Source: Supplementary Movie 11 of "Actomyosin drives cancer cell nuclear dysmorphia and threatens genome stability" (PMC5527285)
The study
The authors ask what controls the shape and integrity of the nucleus in human cancer cells, using RNA interference, drugs acting on the actomyosin cytoskeleton, and imaging in culture and in tumours grown in mice.

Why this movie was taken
It is the untreated member of a pair; the other movie shows a tumour treated with the ROCK inhibitor Y-27632. Human MDA-MB-231 breast cancer cells were injected under the fourth nipple of nude mice. Once a tumour had formed, its margin was exposed in the anaesthetised mouse and imaged by laser scanning microscopy, 20–80 µm from the margin. The cells stably express AcGFP-LAP2β (green), a marker of the nuclear envelope. They also express H2B-mCherry, a chromatin marker, which is not shown here. Single panel; one frame per minute for about 40 min. The printed clock and scale label appear flipped. Scale bar 20 µm; a colour-scale bar is at top right.

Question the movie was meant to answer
What do the shapes of cancer cell nuclei look like in an untreated tumour in a living animal, and do they stay the same or change over time?

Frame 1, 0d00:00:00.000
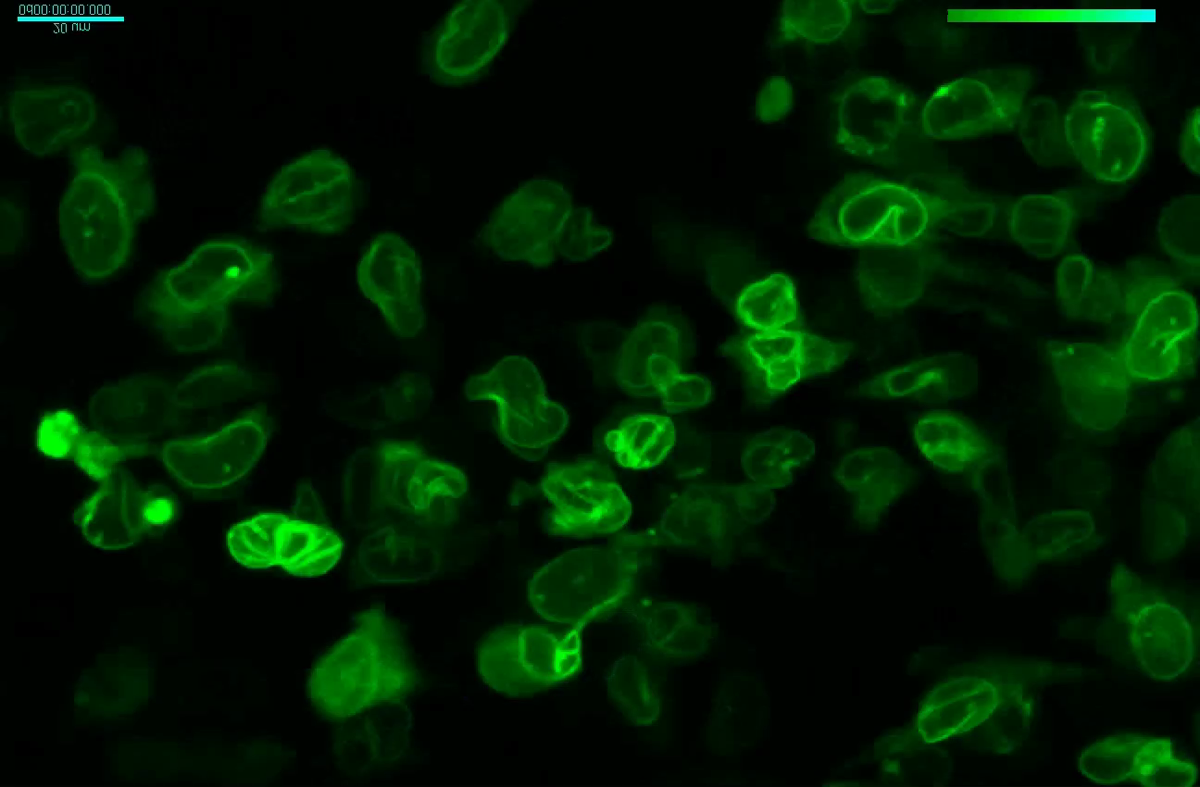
These are human breast cancer cells near the margin of a living mouse tumour, and LAP2β outlines their nuclei because it sits in the inner nuclear membrane, where it binds lamins and chromatin. A nucleus holds its shape through its lamina and chromatin, while the cell's actomyosin can squeeze or pull on it, partly through linker proteins that span the envelope. ROCK promotes myosin II contraction, so this untreated tumour provides the baseline for asking how much contractility deforms nuclei in tissue.

At the start, the population is already strikingly irregular. Some nuclei are smooth ovals, but many envelopes are indented, lobed or deeply folded: one nucleus has a bent, waisted outline with a side protrusion, and others are crossed by bright LAP2β lines, probably infoldings where membrane is doubled. Small rounded compartments beside some larger nuclei could be lobes, blebs or separate micronuclei; one optical section cannot decide. Fainter signal around several nuclei probably reflects LAP2β in the endoplasmic reticulum, and a few compact, very bright bodies may be dying cells or debris.

Contraction, crowding by neighbours and matrix, or a weak lamina could each produce these shapes. One frame cannot show whether they are fixed or being actively remodelled.

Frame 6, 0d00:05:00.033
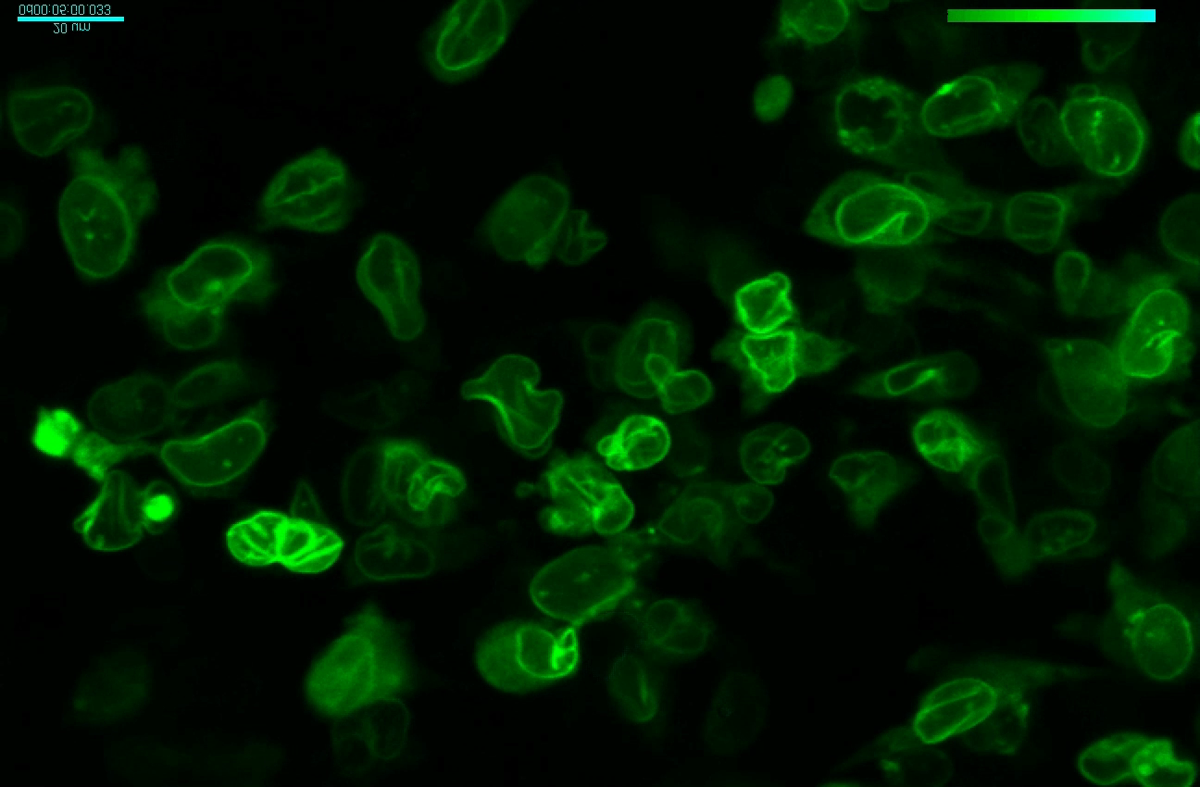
Some nuclei are being remodelled within minutes, while others hold their shape. The bent nucleus changes most: between about two and five minutes its smooth lower lobe becomes angular and a notch deepens in its flank beneath the upper lobe, so the envelope is probably buckling under local force. Just below, the inner folds of the heavily creased nucleus rearrange beside a rounded lobe that stands clear at one end, and the peaked fold in a nucleus on the crowded side flattens. A small bud on a thin stalk beside the creased nucleus also looks nuclear: the companion chromatin recording of these same nuclei shows H2B in it.

The smooth bean-shaped nucleus and several ovals barely change, so a tissue-wide push is an unlikely cause. Uneven actomyosin pulling within individual cells fits better, but neighbours squeezing or nuclei turning could contribute. The whole field also becomes crisper over these minutes, so finer LAP2β lines and newly visible faint outlines are not evidence of new folds. Irregular shape need not mean active change: the brightly pleated pair stays folded almost as before, suggesting some folds are longer-lived.

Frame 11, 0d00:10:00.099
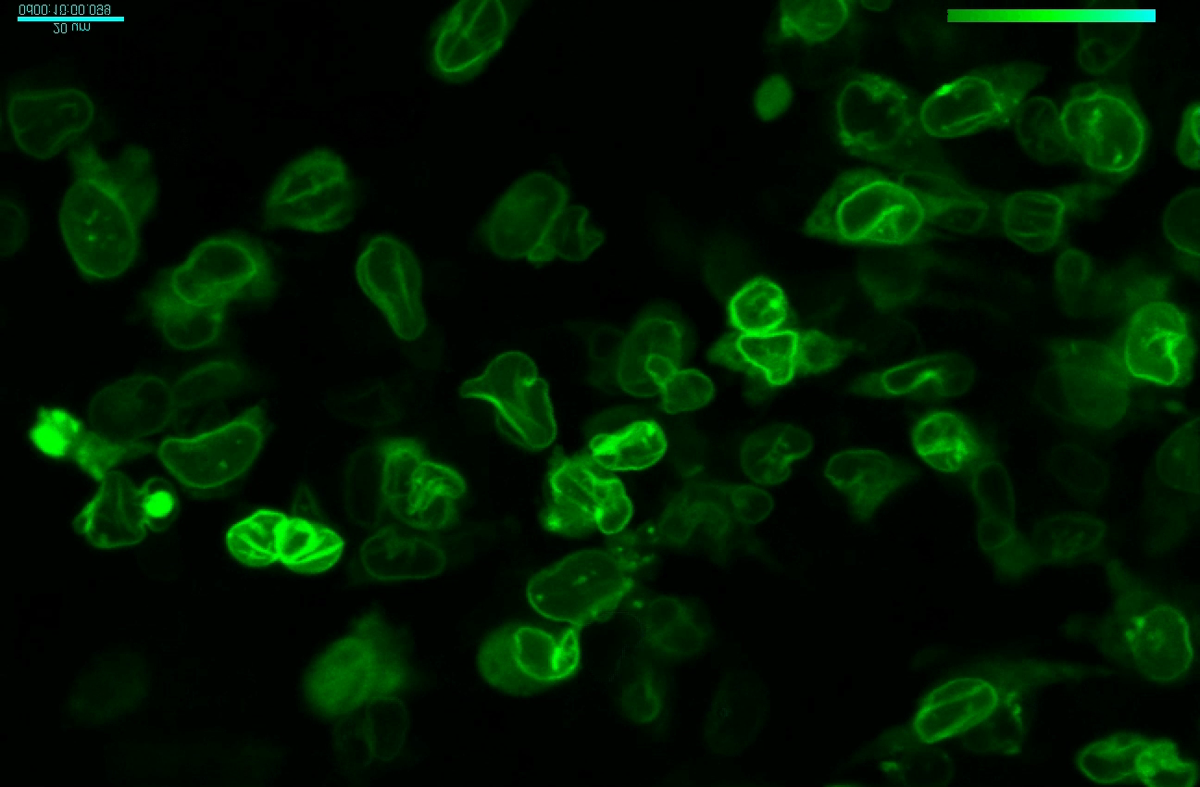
Remodelling goes in both directions: some envelopes become rounder while others fold further, as expected if local forces on each nucleus fluctuate. In the stacked bright pair, the boxy upper nucleus draws in its corner knob from about seven minutes and is rounder by nine to ten, with a bright LAP2β spot, probably a pinched infolding, where its flank notch has closed. Its lower partner loses much of its internal creasing and becomes a cleaner wedge. These deformations are therefore at least partly reversible. Elastic push-back is one explanation; in cultured cells, spare lamina area also lets nuclei change shape with little resistance, so an indentation need not mean a large force (PMC8730821).

The bent nucleus keeps changing: its flank notch narrows to a bright crease, and its lower half straightens along a long fold. The lobed nucleus beside it stretches into an oval, a nucleus at the far crowded edge shortens and broadens around a central fold, and the stalked bud beside the creased nucleus leaves the section.

The bean-shaped nucleus and pleated pair still hold their shapes, again favouring cell-by-cell forces. Contractility is a likely source, but nuclear rotation through a single optical section could mimic part of this.

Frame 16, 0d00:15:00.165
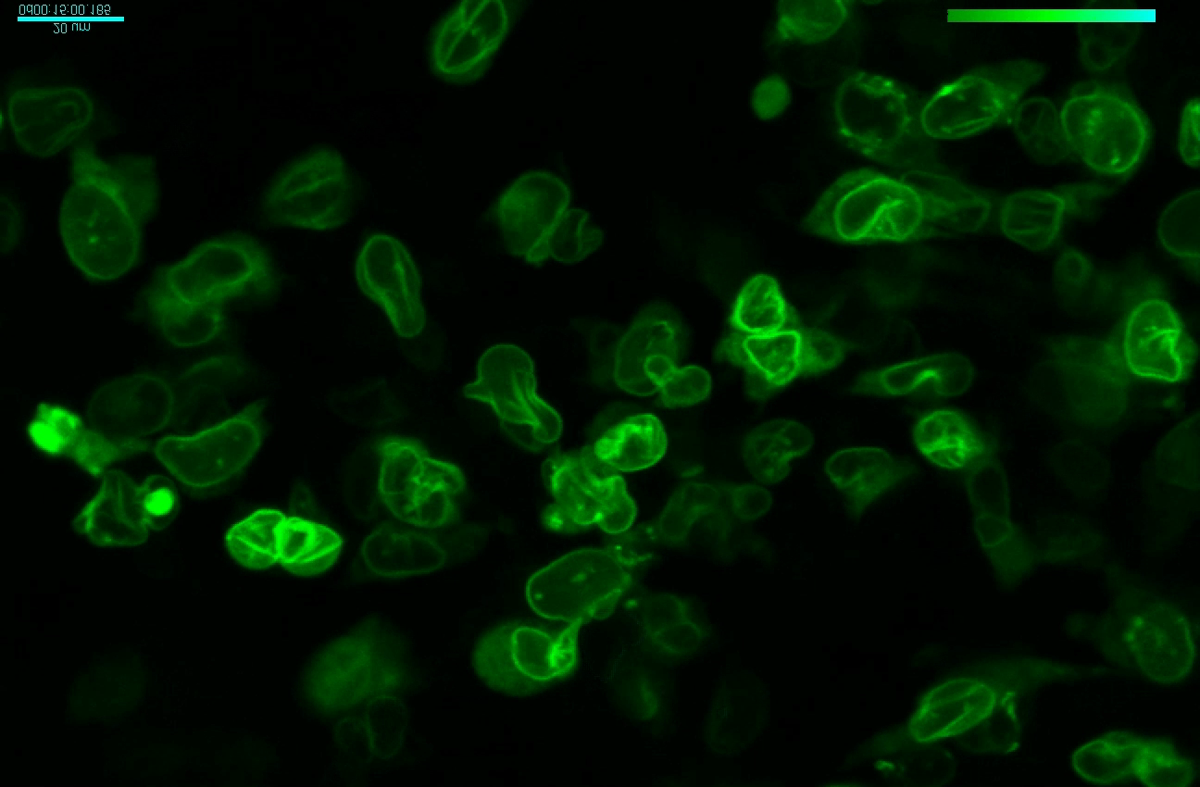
Folding and rounding continue in different nuclei, and even within one nucleus over time, so these envelopes seem to be under fluctuating force rather than settling into a final shape. In the stacked bright pair, the upper nucleus that had rounded up loses that shape again, becoming tapered and creased with several LAP2β lines, while its wedge-shaped partner becomes a more compact triangle. That supports reversible deformation in both directions.

The bent nucleus changes gradually: its side protrusion stays pointed, its upper lobe fills out, and its lower half narrows into a rounded end crossed by long folds. Probably the envelope wrinkles along the narrowed region as local pressure or tension shifts. The neighbour that had stretched into an oval shortens and rounds, gathering folds at one end. The creased nucleus extends a faint slender projection toward the tail of the bent nucleus from about 12 minutes; the companion recording shows chromatin in it, so nuclear contents are drawn or pushed into a narrow process.

The large smooth oval just below this cluster largely keeps its shape, and the pleated pair stays strongly folded, again arguing against whole-tissue movement. Cell-by-cell actomyosin force remains a likely driver, but this untreated movie alone cannot separate it from neighbour pressure or nuclear rotation.

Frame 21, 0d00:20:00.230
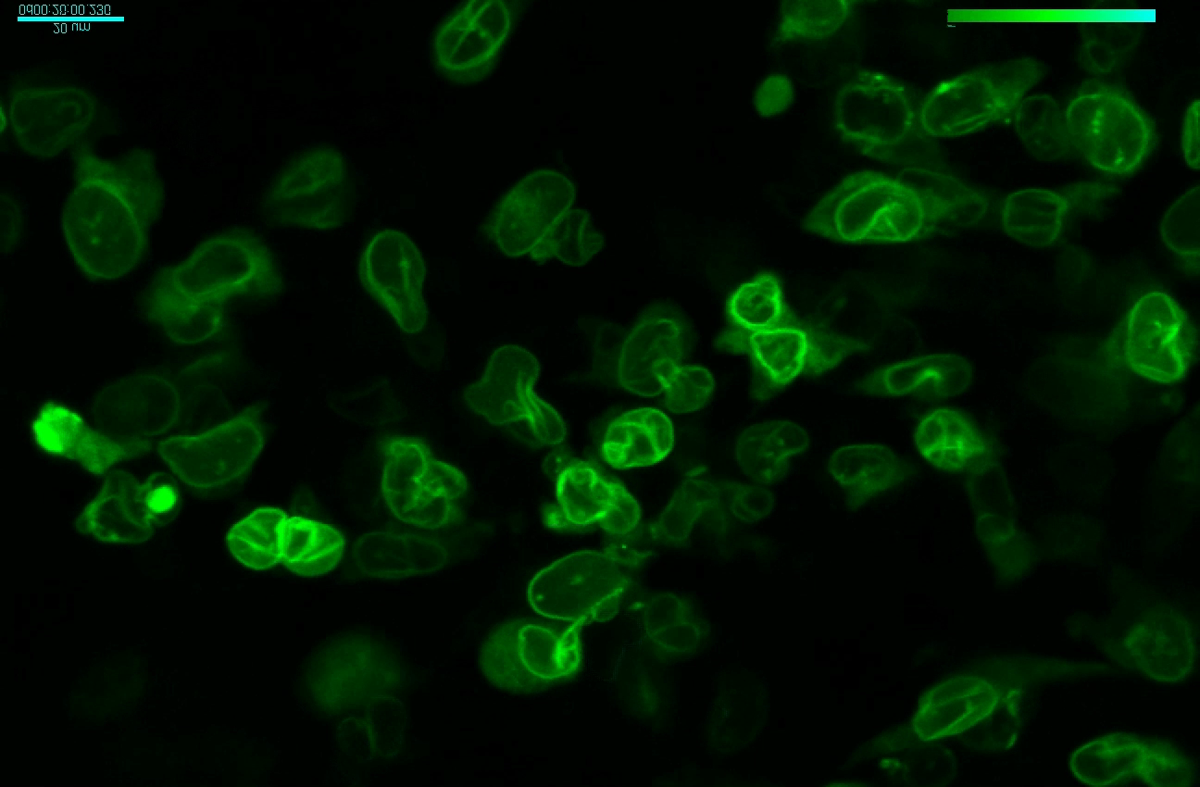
The nuclei keep being deformed and released in place. In the stacked bright pair, the upper nucleus, tapered and creased at 15 minutes, forms a round lower body by about 19 to 20 minutes while its top shrinks to a small cap, so it partly rounds up for a second time after nine to ten minutes. Its triangular partner sharpens its corners. Such reversals suggest force rising and falling around a pliable envelope.

The heavily creased nucleus changes fastest. Its folds rearrange almost every minute, passing through an angular outline before a rounded, LAP2β-rich contour stands out at 20 minutes. Its slender projection now ends in a small LAP2β-rimmed compartment with a bright dot, beside the bent nucleus; a chromatin strand joins the two in the companion recording, so this is probably a nuclear protrusion rather than a free micronucleus. The bright nucleus just above becomes a smoother oval, yet sharp folds still cross it, so rounding the outline need not remove infoldings. The bent nucleus changes more slowly, its pointed side protrusion blunting and broadening into a shoulder while its folded tail persists.

The large smooth oval and the outline of the pleated pair remain nearly steady, although some creases in the pair soften. Fluctuating actomyosin force fits this pattern, though rotation could explain some of the fastest fold changes.

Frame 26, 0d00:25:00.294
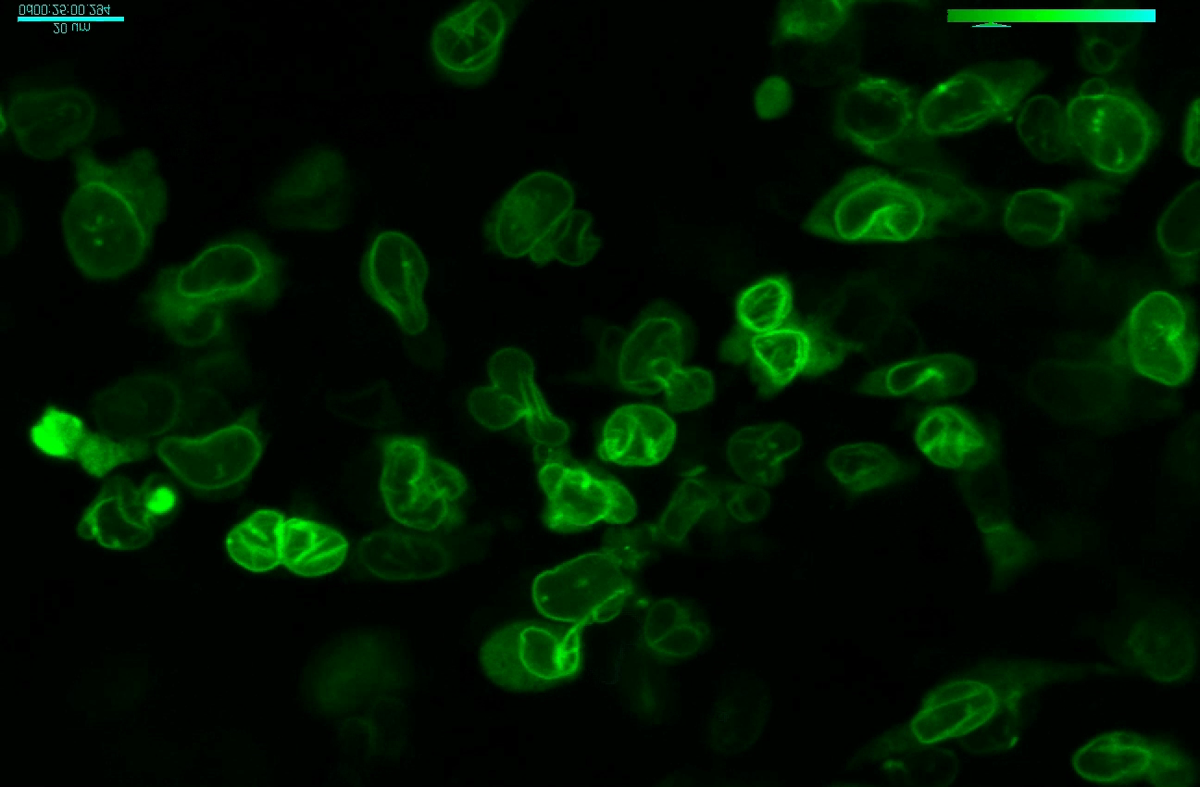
The bent nucleus now divides its outline into distinct lobes, probably because local constriction pinches the envelope while less confined parts bulge. Its broad shoulder changes little at first, then over the last two minutes rounds into a side lobe as the upper lobe narrows. Parallel LAP2β folds run down the neck to a small rounded end. One optical section cannot show how widely these lobes connect, but the companion recording shows chromatin filling all of them.

The heavily creased nucleus loses the rounded contour it had at 20 minutes, first lengthening, then becoming broad and angular, so that rounding was transient; its small protrusion beside the bent nucleus persists. In the stacked pair, the upper nucleus lengthens into a smooth oval while its wedge-shaped partner wrinkles along one side. Another nucleus, at the far crowded edge, loses much of its internal folding but keeps an indented flank.

The pleated pair stays folded and the bean-shaped nucleus keeps nearly the same outline. A slow shift of the tissue through the focal plane probably explains nuclei that fade away or appear, but not such varied reshaping; local actomyosin force remains plausible but untested here.

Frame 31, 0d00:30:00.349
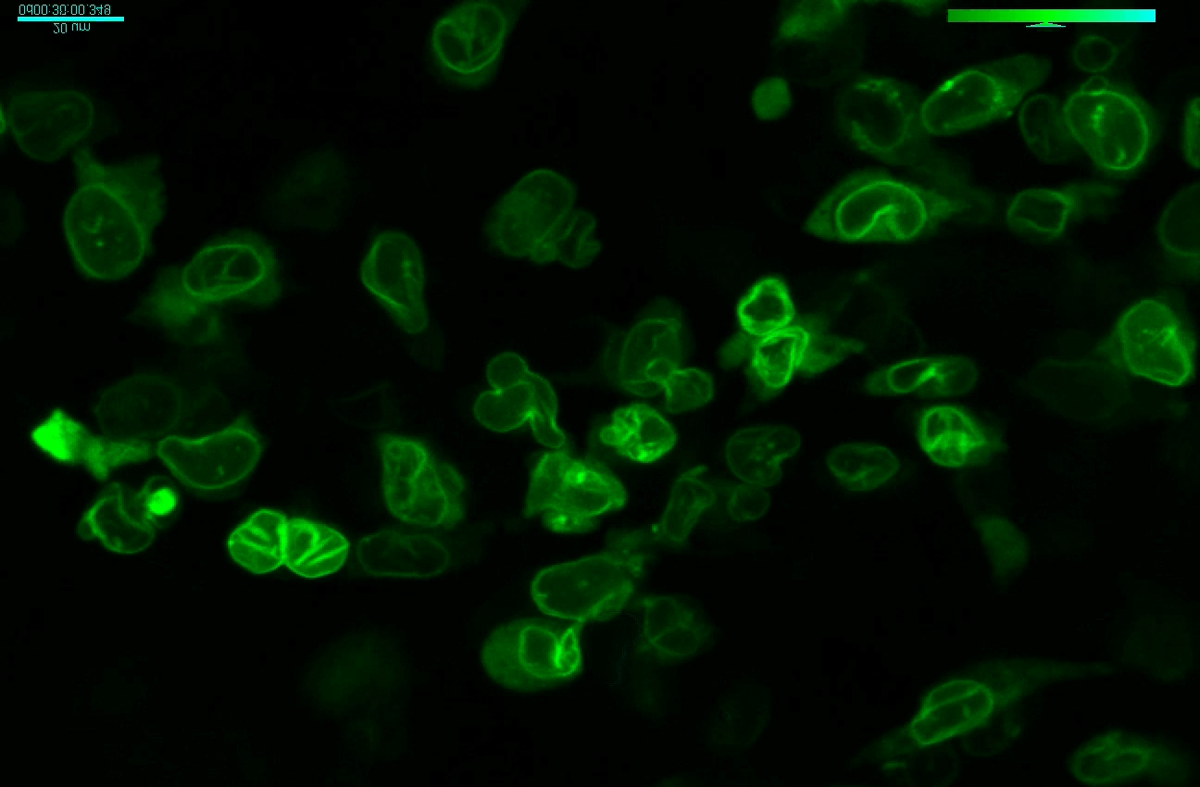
The bent nucleus is being squeezed unevenly: a bright LAP2β crease cuts in between its lobes, leaving the upper one as a round knob on a neck about 5 µm wide while the side lobe rounds out. From about 29 minutes the bundle of folds on the opposite flank opens into another bulge. The companion recording shows chromatin filling these lobes, with its sectioned area almost unchanged from 25 to 30 minutes, so the nucleus is being reshaped rather than simply leaving the section, though some tilt is possible. LAP2β still rims the knob, so this shows constriction but does not demonstrate rupture.

The nucleus with sharp folds in a smooth oval holds that outline for about two minutes, then buckles, crumpling into small lobes along one side by 30 minutes. Its heavily creased neighbour expands a side lobe by 27 to 28 minutes where its small protrusion had been, probably as that protrusion widens and fills with chromatin. It then becomes broad and angular, with bright LAP2β-rich buds at one end. In the stacked pair, the upper oval becomes notched and its partner narrows into a folded wedge, another reversal after smoothing. The nucleus at the far crowded edge loses its flank indentation.

The outlines of the pleated pair and bean-shaped nucleus hardly change, so forces remain local; actomyosin is still the likely, untested source.

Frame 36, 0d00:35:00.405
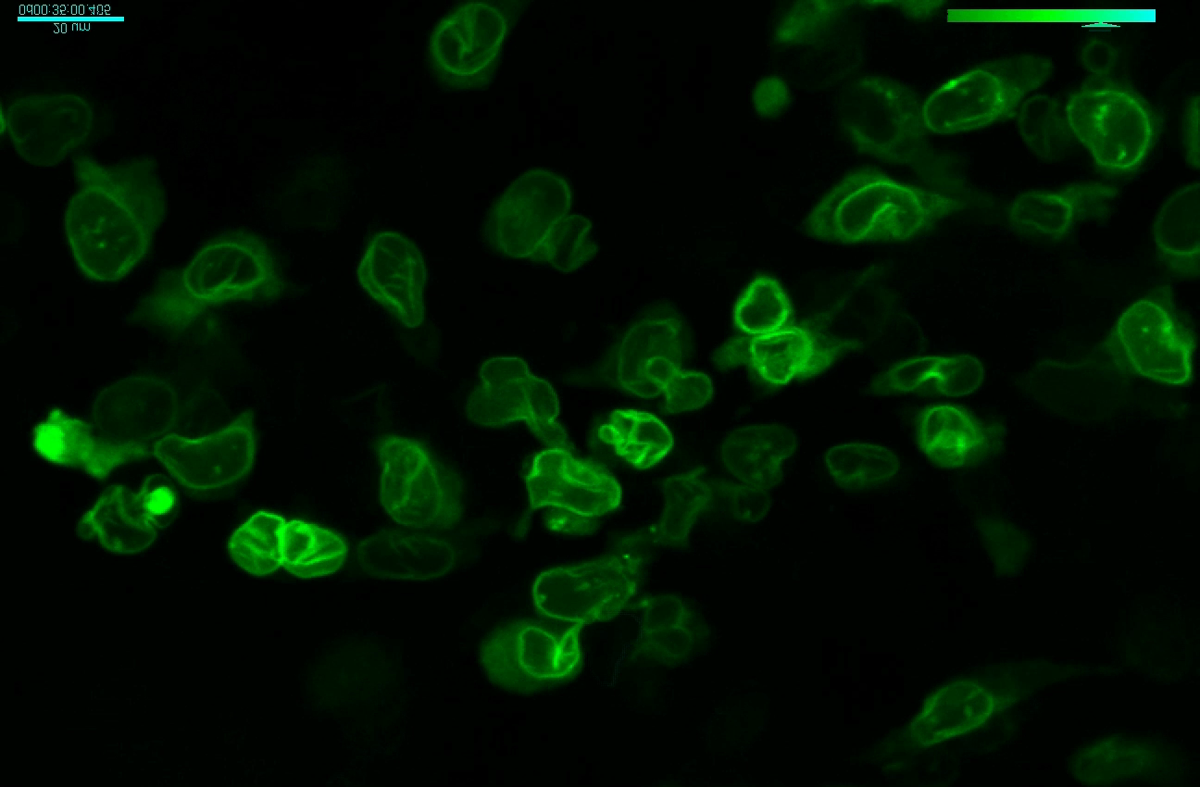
The bent nucleus releases its constriction, so even this marked pinching appears reversible. Its round knob broadens, the neck beneath it opens from about 5 to about 8 µm by 34 to 35 minutes, and the upper and side lobes merge into a broader, angular body above the folded tail. Local squeezing has probably eased, letting the envelope spread again, though a tilt through the section could contribute.

In the stacked pair, the upper nucleus is most deeply notched, almost heart-shaped, at 31 to 32 minutes, then loses the notch and becomes pear-shaped with a tapered top, as a second outline widens beside its partner. The heavily creased nucleus resolves into a smoother, waisted outline with a LAP2β-rich bud still beneath it, while its crumpled neighbour keeps a small round lobe at one end.

The large smooth oval, nearly steady until now, begins to fold: short LAP2β lines appear inside its far end from about 33 minutes. The pleated pair keeps its outline and the rounded loop beside the contact, although some of one partner's parallel folds weaken, so its folds are long-lived but not fixed. Fluctuating contractility remains a plausible but untested cause.

